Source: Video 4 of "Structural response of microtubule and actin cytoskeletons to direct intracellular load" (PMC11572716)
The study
The authors inject PEG-passivated ferrofluid into the nucleus of living Chinese Hamster Ovary (CHO) cells, pull on it with magnetic tweezers (forces of nN order), and measure how the microtubule and actin cytoskeletons respond.

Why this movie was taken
It is the drug-treated case of the "creep" experiment, in which a roughly constant force is applied to the nucleus. The cell was treated with latrunculin B (0.2 µM, from 30 min before measurement), which inhibits actin polymerization and disrupts filamentous actin. Spinning-disk confocal images show microtubules labelled with EGFP-tubulin (grey). Left: images alone. Right: the same images overlaid with green arrows giving local microtubule displacement, computed by Particle Image Velocimetry. Frames are 1 s apart; the printed clock runs from 00:00 to 00:09. White bar 10 µm; the green arrow above it is the displacement key, 0.2 µm. The force direction, and whether 00:00 is exactly the force onset, are not stated for this movie.

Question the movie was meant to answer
In a latrunculin B-treated cell, how do microtubules in different parts of the cell move while the nucleus is pulled?

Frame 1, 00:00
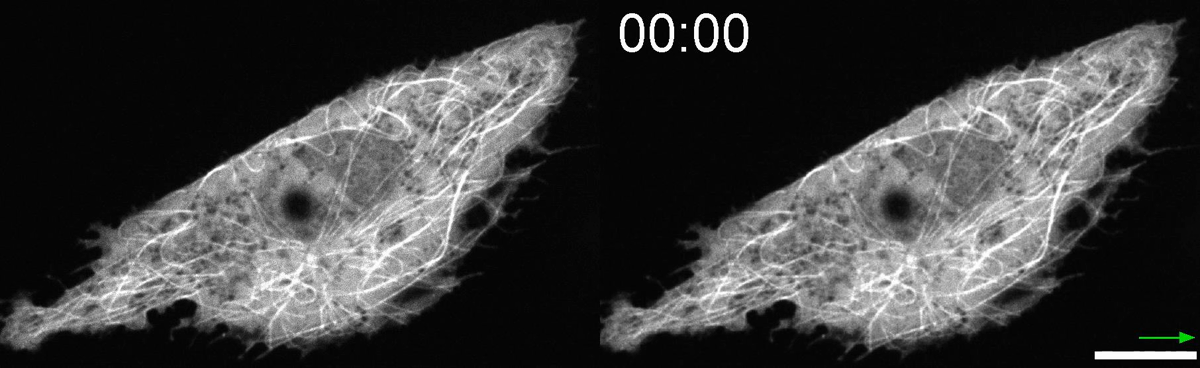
This CHO cell holds its nucleus inside a microtubule network, whose stiff filaments can carry load and transmit movement. In interphase cells, microtubules typically grow from the centrosome and are coupled to the nucleus through motors and nuclear-envelope linkers, while the actin meshwork surrounds and braces them. Latrunculin B sequesters actin monomers and so depletes filaments, although 0.2 µM may leave some behind. The experiment asks how far a pull on the nucleus spreads through the microtubules once that support is weakened.

At this reference time the network is extensive and, as far as one frame can tell, largely intact. EGFP-tubulin filaments converge on a bright focus beside the nucleus, probably the centrosome, and long bundles run toward both ends of the elongated cell. Some microtubules cross above or below the nucleus, while others curl into tight loops along its far side, so bending was present before any measured displacement. The nucleus appears as a dim, tubulin-poor area; the round void of about 3 µm in it is most likely the ferrofluid, where force would enter. Spiky, notched margins fit weakened cortical actin, but without an untreated comparison they don't prove it. No displacement arrows appear yet, so any load response remains to be seen.

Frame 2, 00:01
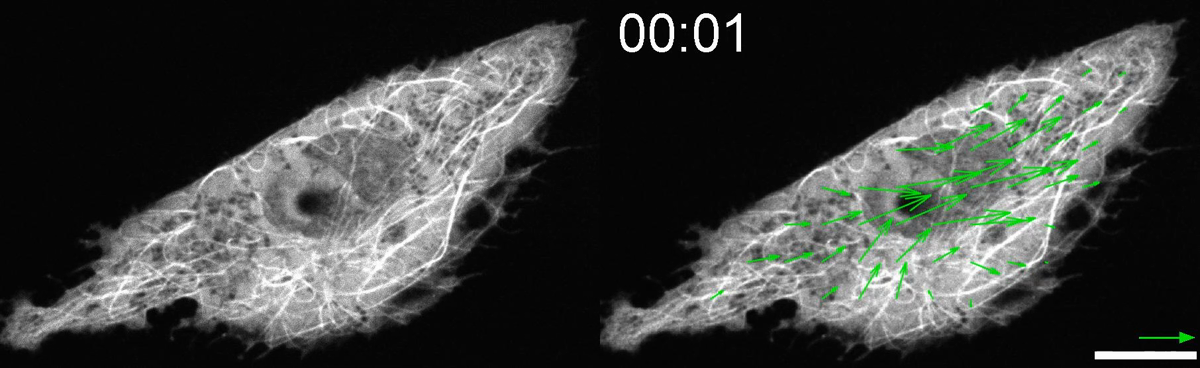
The nucleus has begun to yield to the pull, and it carries the surrounding microtubules with it. The void moves about 1.3 µm toward the cell's broad end and loses its round outline, which supports its being the ferrofluid. The nucleus as a whole shifts less: its front advances roughly 0.5 µm and its rear outline about 0.7 µm, so much of the drop's movement goes into deforming the nuclear interior. A brighter crescent opens directly behind the drop, inside the nuclear outline, with dim nucleoplasm still beyond it. Tubulin-rich fluid has probably entered the wake, either as cytoplasm in a dent of the nucleus or through a hole in the envelope.

Microtubules respond within the same second. Measured against the scale bar, those behind, ahead and on the centrosome side of the nucleus move about 0.15–0.3 µm, mostly along the pull; on the centrosome side they are drawn obliquely toward the nucleus, as expected if linkers or viscous cytoplasm couple them. The arrow key would give somewhat less. Movement almost vanishes at the extreme tail, tip and margins, which adhesions probably hold. On the forward flank a few microtubules turn outward, perhaps with displaced cytoplasm.

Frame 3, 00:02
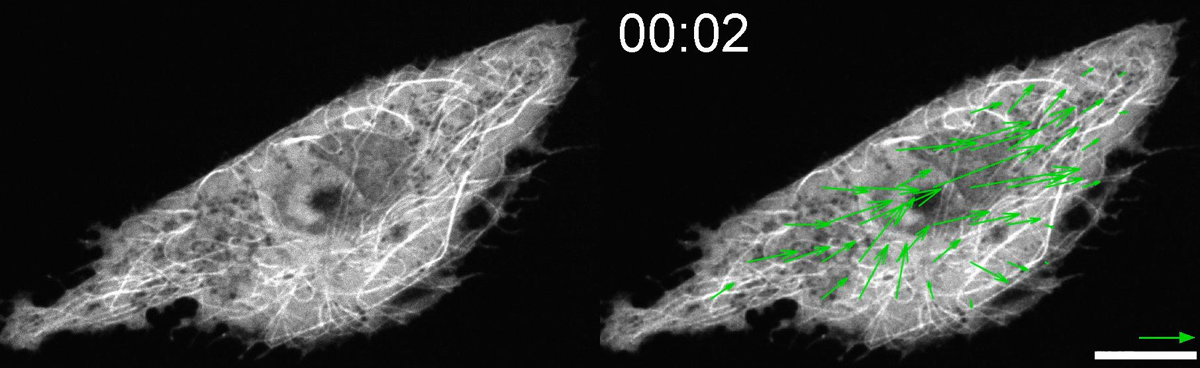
The nucleus keeps creeping under load, while the microtubules' first rapid response is already slowing. The ferrofluid advances about another 1.4 µm toward the broad end, becoming smaller and more irregular in this optical plane. The rear nuclear outline follows by about half that and the front by 0.3–0.4 µm. The drop is therefore mostly moving through the nuclear interior, probably as chromatin yields; other magnetic-tracer work finds chromatin viscoelastic (PMC10416959). The bright wake behind the drop widens, and the dim nucleoplasm beyond it narrows to a rim.

The arrows match movement accumulated since 00:00, so longer arrows need not mean faster movement. In this second, microtubules behind the nucleus and on its centrosome side add roughly 0.1–0.2 µm, less than before, while those nearer the broad end add only a few hundredths. A quick, elastic-like step followed by slower creep fits a viscoelastic network. Vectors over the nucleus may track the drop's changing edge rather than microtubules. Outward displacement on the forward flank grows to about 0.3 µm, so it is unlikely to be flicker. The far tail and margins still barely move, so transmission remains local.

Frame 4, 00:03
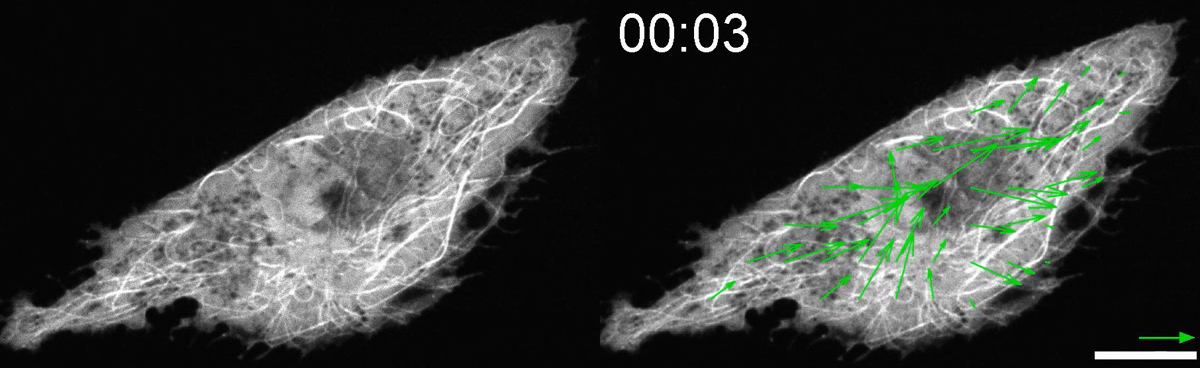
The nucleus is still creeping, but the ferrofluid's advance is slowing, to about 1 µm in this second. Its rear edge closes up by more than 1 µm while its front gains only about 0.4 µm, so the drop is probably packing against stiffer chromatin or the forward nuclear envelope, or part of it is leaving this optical plane. The fine microtubules crossing in front of it move by about 0.3 µm, much less than the drop, which suggests they lie above or below the nucleus rather than in its path.

Behind the nucleus and on its centrosome side, microtubules keep moving forward, but by only about 0.05–0.1 µm in this second; ahead they add a few hundredths. A curved filament at the rear nuclear edge shifts forward by roughly 0.4 µm. Inside that edge, the dim rim of nucleoplasm brightens until it blurs into the tubulin-rich wake, perhaps as the nucleus thins or tilts, or as tubulin enters it.

On the forward flank the outward displacement still grows but more slowly, to nearly 0.4 µm, so material there is probably being squeezed sideways. The lone vector pointing across the nucleus is probably a tracking error. The far tail remains nearly unmoved.

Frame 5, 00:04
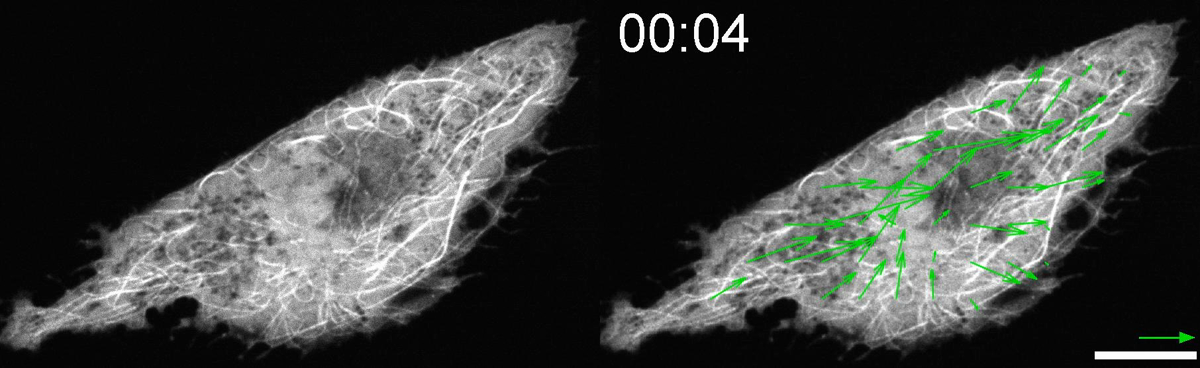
The nucleus is still creeping, and its dark content retreats forward faster than the microtubules around it move. The ferrofluid's profile advances perhaps another 0.5–0.7 µm, losing contrast and spreading along the rear of the remaining tubulin-poor area, so the drop is probably flattening or leaving this plane. The rim of nucleoplasm behind it is now about as bright as cytoplasm. The sharp dark border therefore lies roughly 5 µm ahead of where the rear nuclear outline was last distinct, and need not be the envelope itself. It may be an envelope pressed in by cytoplasm, or the edge of packed chromatin with tubulin behind it. EGFP-tubulin is far too large to pass nuclear pores passively (PMC6451007), so the second reading needs a breach.

Microtubules crossing the nucleus move about 0.3 µm, again less than the drop. Behind the nucleus and on its centrosome side, filaments continue forward by about 0.07–0.1 µm. Several arrows there shorten although the filaments do not move back, so the arrows are probably losing changed texture rather than reporting recoil. Close to the nuclear front, cytoplasm is pushed ahead by 0.1–0.25 µm, but microtubules nearer the broad end add almost nothing. The far tail stays nearly unmoved.

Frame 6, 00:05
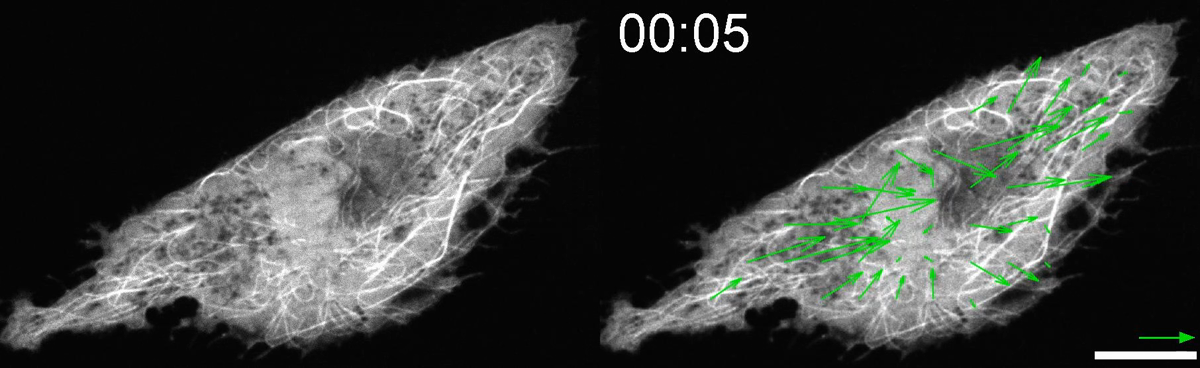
The dark nuclear area is still withdrawing forward, and unevenly. Its sharp rear border advances about 1 µm along the middle, while the part farther from the centrosome gains only 0.3–0.5 µm, so the nucleus is probably deforming or folding. The sharp border shows that tubulin does not mix freely into the remaining dark nucleus, though it does not exclude entry behind it. The ferrofluid's dark profile shrinks to narrow strips, consistent with flattening or leaving this plane. Fine microtubules there bow and shift by about 0.3 µm, so they are partly bypassed and partly dragged.

On the centrosome side, microtubules keep moving toward the nucleus at about the same slow rate, 0.05–0.12 µm in this second. The arrows there shorten again without any backward filament movement, so they are not good evidence of relaxation or slip. Behind the nucleus the creep also continues, at 0.03–0.07 µm. Outward movement on the forward flank has stalled at about 0.2–0.4 µm and holds there rather than recoiling. Toward the broad end microtubules are nearly still, while organelles against the nuclear front are pushed about 0.2 µm farther. Vectors that swing across the nucleus probably track its changing edge.

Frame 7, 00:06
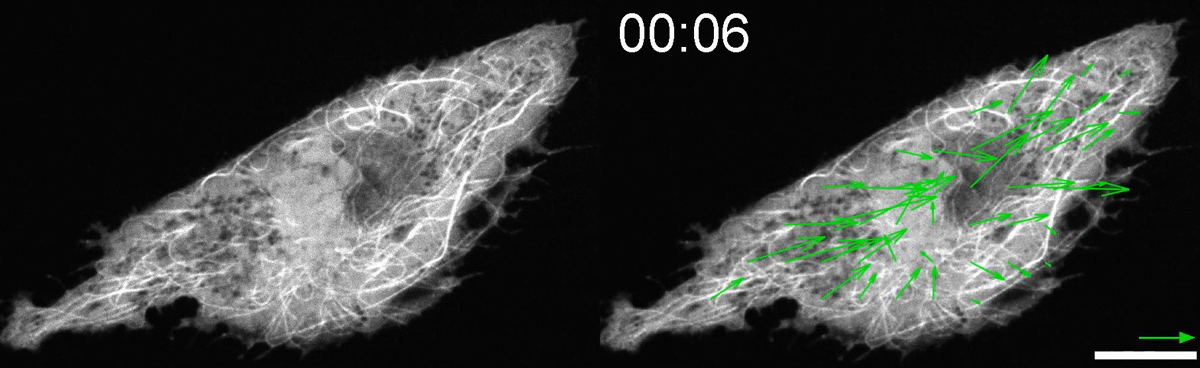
The dark nuclear area keeps withdrawing forward, and its rear border is now moving along more of its length. The part that lagged a second ago, away from the centrosome, advances about 1.3 µm as a blunt tubulin-rich lobe, while the part nearer the centrosome gains about 0.6 µm. Whatever was holding the lagging border has probably yielded or slipped. The space left behind fills with nearly featureless tubulin signal, which suggests soluble tubulin flows in faster than filaments can be dragged or regrown. Fine microtubules at the border shift by roughly 0.4 µm, so they are carried with it in part. A hook-shaped filament beside the lobe closes further on itself, as if its slack were being pushed into a smaller loop.

Around the nucleus the slow creep continues without a clear change. Microtubules behind it and on its centrosome side move 0.05–0.12 µm forward, and cytoplasm against the nuclear front is pushed by up to 0.3 µm, while filaments nearer the broad end gain only a few hundredths. The outward-shifted microtubules on the forward flank hold their position. The longer arrows ahead therefore do not show a stronger pull there, and some arrows over the nucleus probably follow its edge.

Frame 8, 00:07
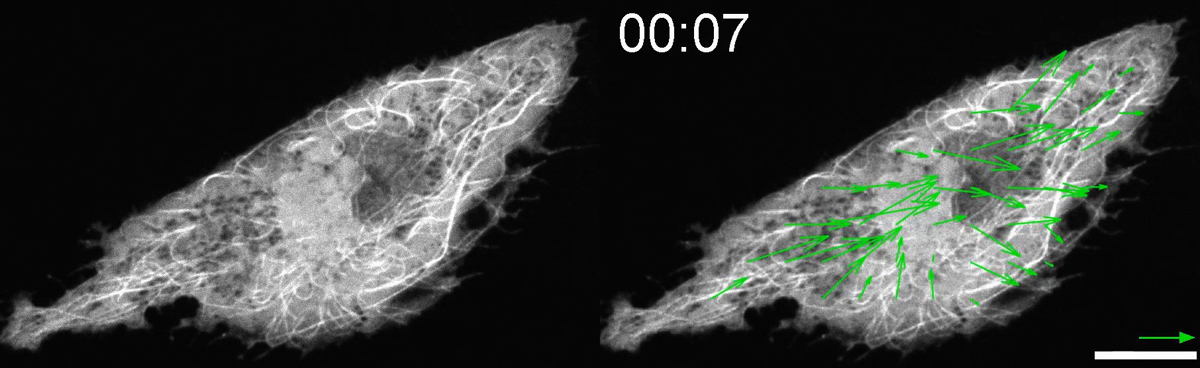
The dark nuclear area is still withdrawing, now along its whole rear border. The part near the centrosome advances about 0.9 µm and the lobe on the other side about 1.1 µm; the notch between them gains less, about 0.4 µm. A fine curved microtubule along the centrosome-side part moves about half a micrometre with it, so it is probably pressed against or linked to the border. On the opposite side, the hook-shaped filament has tightened to a ring just over 1 µm across, probably as the passing border or inflowing cytoplasm bends its free end.

The tubulin-rich area left behind contains few of the dark organelle-like spots of neighbouring cytoplasm. Those organelles stop at a sharp line close to where the rear nuclear outline was last seen, which favours tubulin entering former nuclear space over cytoplasm simply flowing across; cytosol arriving ahead of organelles remains possible.

The creep quickens slightly. Microtubules behind and on the centrosome side of the nucleus move about 0.1 µm in this second, and those just ahead of it about 0.2 µm, while nearer the broad end they still move only 0.02–0.05 µm. The forward-flank microtubules hold their outward shift, so the changing arrows there are probably tracking noise.

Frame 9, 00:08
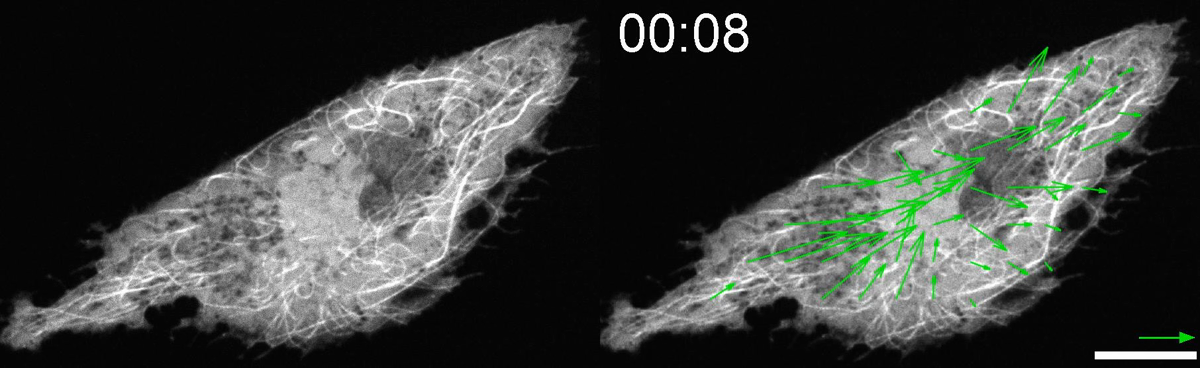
The dark nuclear area keeps withdrawing, and the cytoplasm on every near side of it moves along. Its rear border advances about 0.6 µm near the centrosome and 0.4 µm along the opposite lobe, but about 1 µm at the notch between them. The remaining tubulin-poor area narrows there, leaving a rounded pocket on the centrosome side joined to the rest by a dark seam, probably because the nucleus is folding or tilting. The fine curved microtubule along that pocket is no longer distinct, so it may have been pressed against the border or left this plane.

On the centrosome side, microtubules move another 0.1 µm or slightly more toward the nucleus, about as in the previous second. Their arrows lengthen more than the filaments move, so strong new recruitment is not shown. Behind the nucleus, movement stays near 0.08 µm. Just ahead, the response grows: cytoplasm against the nuclear front is pushed about 0.4 µm and some microtubules on the way to the broad end move 0.1 µm after several nearly still seconds, so the advancing front is probably reaching them. The longest vector lies over nearly filament-free tubulin and may track the advancing border. The ring and the large curls beyond it stay put.

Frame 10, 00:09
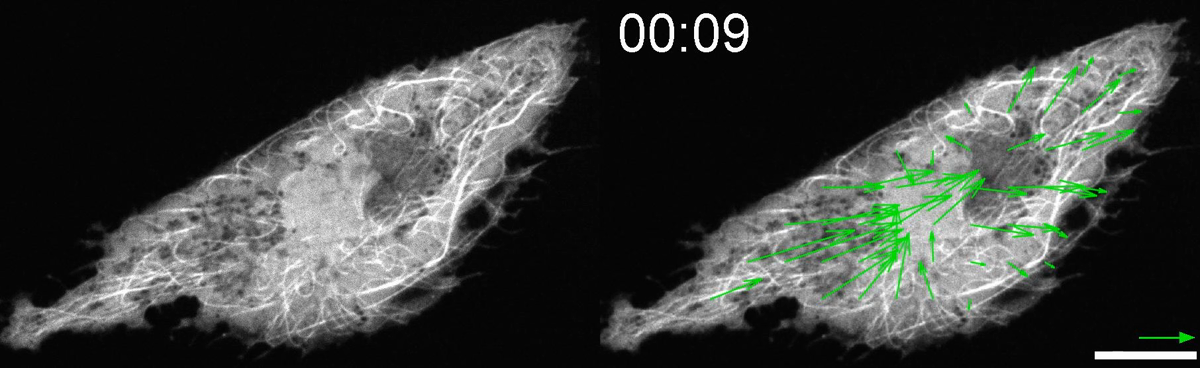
The dark nuclear area is still withdrawing when the record ends. The lobe of its rear border advances nearly 1 µm, while the edge of the centrosome-side pocket gains about 0.6–0.7 µm. That pocket loses some dark contrast and shows fine filaments across it, so the nucleus there has probably tilted or thinned out of this plane. The tubulin-poor area has shrunk by about a third since 00:03.

Microtubules on the centrosome side move about 0.15 µm in this second and those behind the nucleus 0.06–0.09 µm. Since 00:00 they have moved roughly 1–1.3 µm and 0.6–0.8 µm. Ahead, movement falls off steeply: cytoplasm against the nuclear front has been pushed 2–3 µm, microtubules a few micrometres farther 0.5–1 µm, and those near the broad end 0.2–0.3 µm. On the forward flank, microtubules nearer the nucleus have swung forward, while those toward the margin keep their small outward shift. The vector that reverses over the nucleus probably tracks its changing edge.

Nine seconds bring no plateau: the fast first second gave way to slow creep, slightly faster again at the end. With actin weakened, microtubules still follow the pull, mostly near the nucleus, while the extreme tail and tip move only about 0.1 µm. How much this reflects actin loss needs a matched untreated cell.

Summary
The nucleus, microtubules and cytoplasm are mechanically coupled: a force applied inside the nucleus deforms it and, within the same second, moves the network through envelope contacts, filaments and viscous cytoplasm. At 00:00 the ferrofluid appears as a round void in the nucleus. It advances about 1.3–1.4 µm per second until 00:02, then slows, and its profile is no longer distinct by 00:05, having flattened, dispersed or left this plane.

A tubulin-bright wake opens behind the drop, inside the nuclear outline, at 00:01. By 00:04 it has filled the rear of the nucleus, and the remaining dark area then retreats at 0.5–1 µm per second through 00:09. Its rear border is therefore probably not the original rear outline. The nuclear front also advances, by 2–3 µm. Microtubules move far less, quickly in the first second and then in slow creep. No plateau appears.

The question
The movie answers it by region. The arrows follow displacement accumulated since 00:00; read with their key, they give roughly half the movement measured against the scale bar, which is used here. Microtubules behind the nucleus move forward 0.15–0.2 µm in the first second, then 0.03–0.1 µm per second, reaching 0.6–0.8 µm. Those beneath it, on the centrosome side, converge toward it, mostly reaching 1–1.3 µm; they never recoil, so the arrows that shorten there at 00:04–00:06 are tracking losses. Those ahead jump about 0.15 µm, nearly stop, and in part move again after 00:06; their displacement falls from about 1 µm near the nucleus to 0.2–0.3 µm toward the broad end. Those on the forward flank shift outward 0.2–0.4 µm by 00:03 and hold; the inner ones later swing forward. The extreme tail and tip move only about 0.1 µm. Vectors over the nucleus are unreliable because its boundary changes. The companion microtubule movies, whose captions name no drug, show another cell with a different shape and unknown relative force, so latrunculin's contribution cannot be judged from this pair.

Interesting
First, the organelle-free tubulin zone begins inside the nuclear outline and keeps a sharp rear edge near the original one. This could mean tubulin enters through an injection hole or envelope rupture while chromatin compacts forward; EGFP-tubulin is too large for passive entry through pores (PMC6451007). Cytosol filling a deep dent is the alternative, supported by the steady dimness of the front of the nucleus. A similar bright patch forms behind the drop in the companion cell and lasts tens of seconds beside a dark nucleus, so it does not appear specific to this treatment. Confidence is moderate. Image DNA, lamin and an NLS reporter together in three dimensions.

Second, the bright microtubule focus beneath the nucleus, probably the centrosome, is clear at 00:00–00:01 but indistinct by 00:03, while its surroundings move about 0.6–0.7 µm toward the nuclear front. The pull may shift or tilt the centrosome through its nuclear linkage; confidence is low because defocus suffices. Track a centrin marker in z-stacks, with and without disrupted LINC complexes.

Third, neighbouring curled microtubules behave differently. The large curls beyond the nucleus move only about 0.1–0.5 µm, while a hook at the nuclear edge tightens from roughly 3 µm wide to a ring just over 1 µm across by 00:07. The first may be anchored elsewhere, and the second compressed by the passing border or partly leaving the plane. I am fairly sure of the change, less of its cause. Cut them by laser during loading, and compare cells with disrupted nuclear linkers.

